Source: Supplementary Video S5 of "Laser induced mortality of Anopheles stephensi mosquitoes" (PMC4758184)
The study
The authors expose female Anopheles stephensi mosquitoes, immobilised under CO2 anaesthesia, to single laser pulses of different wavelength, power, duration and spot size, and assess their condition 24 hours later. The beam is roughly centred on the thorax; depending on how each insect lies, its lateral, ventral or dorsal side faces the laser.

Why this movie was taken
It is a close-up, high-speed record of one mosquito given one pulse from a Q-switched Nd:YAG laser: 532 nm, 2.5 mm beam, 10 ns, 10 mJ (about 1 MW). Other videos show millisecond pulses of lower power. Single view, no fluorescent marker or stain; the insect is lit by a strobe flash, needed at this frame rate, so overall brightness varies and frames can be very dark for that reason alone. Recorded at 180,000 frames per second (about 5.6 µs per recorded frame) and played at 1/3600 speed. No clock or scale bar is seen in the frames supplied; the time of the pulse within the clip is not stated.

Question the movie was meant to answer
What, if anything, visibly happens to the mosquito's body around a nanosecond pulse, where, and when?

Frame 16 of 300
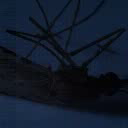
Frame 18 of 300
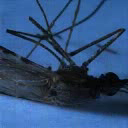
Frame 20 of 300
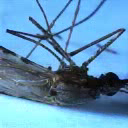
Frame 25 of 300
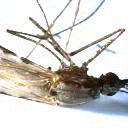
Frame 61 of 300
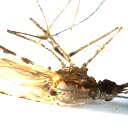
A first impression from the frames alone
The eye bursts while other dark structures near the aim point stay whole. Seen: the eye is a smooth dome in frame 31 and a collapsed, irregular mass by frame 39. Earlier notes place a dark jet and spray at frame 32. The brown thoracic wall, dark leg bands and dark wing-edge scale patches show no plume, notch or loss, although the thorax was the nominal target. Established: nanosecond 532 nm pulses heat pigment granules faster than heat diffuses out, so local vaporisation is possible. Inference: the eye combines dense screening pigment with wet tissue under a thin transparent cornea, so vapour forms below a weak lid. Thoracic pigment lies in stiff, drier cuticle. The weak point would then be pigment over water under a thin window, not darkness alone. The rival explanation is a beam sitting forward or having a hot spot on the head.

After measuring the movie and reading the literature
One laser pulse bursts one mosquito's eye
In the one mosquito filmed, the visible eye sprays material and caves in within roughly ten to twenty millionths of a second of a green laser pulse while most of the thorax keeps its shape, but the thorax is not untouched and the film cannot show whether the eye is weaker or simply got more light.

What decides the reader's explanation could not be tested. No beam map belongs to this shot, neither head nor thorax was masked, there are no white-eyed insects or sections, and one mosquito received one nanosecond pulse. The claim kept is therefore narrow: in 1 of 1 animals the visible eye burst.

That burst is real and faster than first described. The eye is a smooth dome through frame 30. In frame 31 it lightens and probably swells, by less than about a pixel. In frame 32 a jet and spray leave it, and by frames 33-34 the dome has flattened. All 47 newly dark background pixels in frame 32 lie above the head. The head then moves away from the jet while the thorax at first barely moves, as recoil would predict.

Most other dark parts keep their shape. Coxae, scutum, femur band and a wing patch change about as much across the pulse as before it; the eye changes tenfold. But the thorax is not silent. A round knob at its front end turns orange in frame 31 alone, about fifty times beyond the largest undisturbed fluctuation, and stays slightly brighter. Pleura and wing base residuals double, and the test is noisy: a later no-pulse interval gave 18.1 at the femur band. Small thoracic changes cannot be excluded. The farther wing patch probably lay outside the beam, so its survival says little.

Vapour forming around eye pigment is the likeliest local cause, by inference. A quoted melanosome cavitation threshold at this wavelength and pulse length, 0.097 J/cm2, is below the nominal dose of 0.20-0.25. Against an easy match, rapid cavitation in that phantom needed 1.37 J/cm2 and quoted disruption 3.0, and mosquito eye pigment is different.

Why the eye and not the thorax remains open. The authors' drawing puts the head inside a beam of similar size, while their shadow image puts it nearer the edge. A faint one-frame excess covers the body from mid-thorax forward, which would fit a forward beam, but it is weak in three of four brightness bands at the head and absent in nearby legs. The beam profile is also uneven. Tissue weakness and uneven light remain close rivals.

In the millisecond movie S4 smoke rises behind the thorax and no eye burst is visible, but beam, pulse and pose all differ. The paper notes material ejection and momentum without naming the eye. Pigment-selective nanosecond damage is known; this is one new case of a known kind.

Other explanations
1. Beam forward of mid-thorax, or hot spot on the head: about 40%, and may act together with tissue differences. For: one-frame excess from x=64 to the right edge, strongest at the anterior knob; Fig. 4a profile is uneven. Against: only a few grey levels in compressed video; weak in three of four brightness bands at the head end; none in upper legs at x=105-127; could be light emitted or scattered by knob and eye.
2. Geometry and visibility: about 15% as main reason. For: eye is in profile on white, thoracic ejecta towards the camera or internal rupture would be hidden; pleura and wing base residuals double. Against: coxae are also in profile and show no spray.
3. Poor controls: partly true. Wing-edge patches are about 48 and 71 px from mid-thorax, so one is near the beam edge and the other probably outside; the dark femur band (about 25 px) is the better control and is unchanged across the pulse, though its residual is noisy later.
4. Illumination, saturation or codec artefact: below 2% for the burst. Brightness drift is smooth and larger whole-frame jumps come later, at frames 40, 52 and 64; spray and collapse are local and lasting.
5. Plasma or burning at the corneal surface rather than vapour within: about 15%. No saturated flash at the eye; the orange knob could be emission or fluorescence.

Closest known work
Nearest opened: PMC4758184 (source), same movie, ejection and momentum reported. Left as new: naming the eye as the source, its timing and collapse, and the one-frame response of an anterior thoracic knob, in one animal.
Nearest mechanism, opened: PMC12125047, nanosecond 532 nm melanosome cavitation in a phantom; same mechanism class, no insect eye; it quotes the 0.0974 J/cm2 threshold from Schmidt et al. 2014, not read by me.
PMC11339075 (abstract opening only): selective nanosecond removal of retinal pigment epithelium; vertebrate cell layer.
PMC7481216 (word search) and PMC11002038 (word search): mosquito laser dosing; passages returned describe no eye rupture.
Nine searches of open-access titles and abstracts showed no compound eye rupturing under a nanosecond pulse; that is a limited search.

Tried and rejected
Strobe drift or whole-frame jumps as cause: rejected by timing and locality. Spray from coxae, wing patches or legs in frames 32-36: none beyond up to 3 px near the knee; later dark pixels are moving legs and specks. Bright-fragment tracking failed after frame 42, so no speed is given. Frame-31 excess as a beam footprint: suggestive only; brightness bands and legs disagree. Gain-corrected residual: clear for the eye, too noisy to exclude small thoracic changes (mesonotum 10.5, femur band 18.1 in a no-pulse interval). S4 automatic boxes confounded by slow drift; only the visible plume is used. Tracking after frame 60 hit search limits and is not used. Corrected from my first version: the search count (nine, not ten) and the strength of the swelling claim.

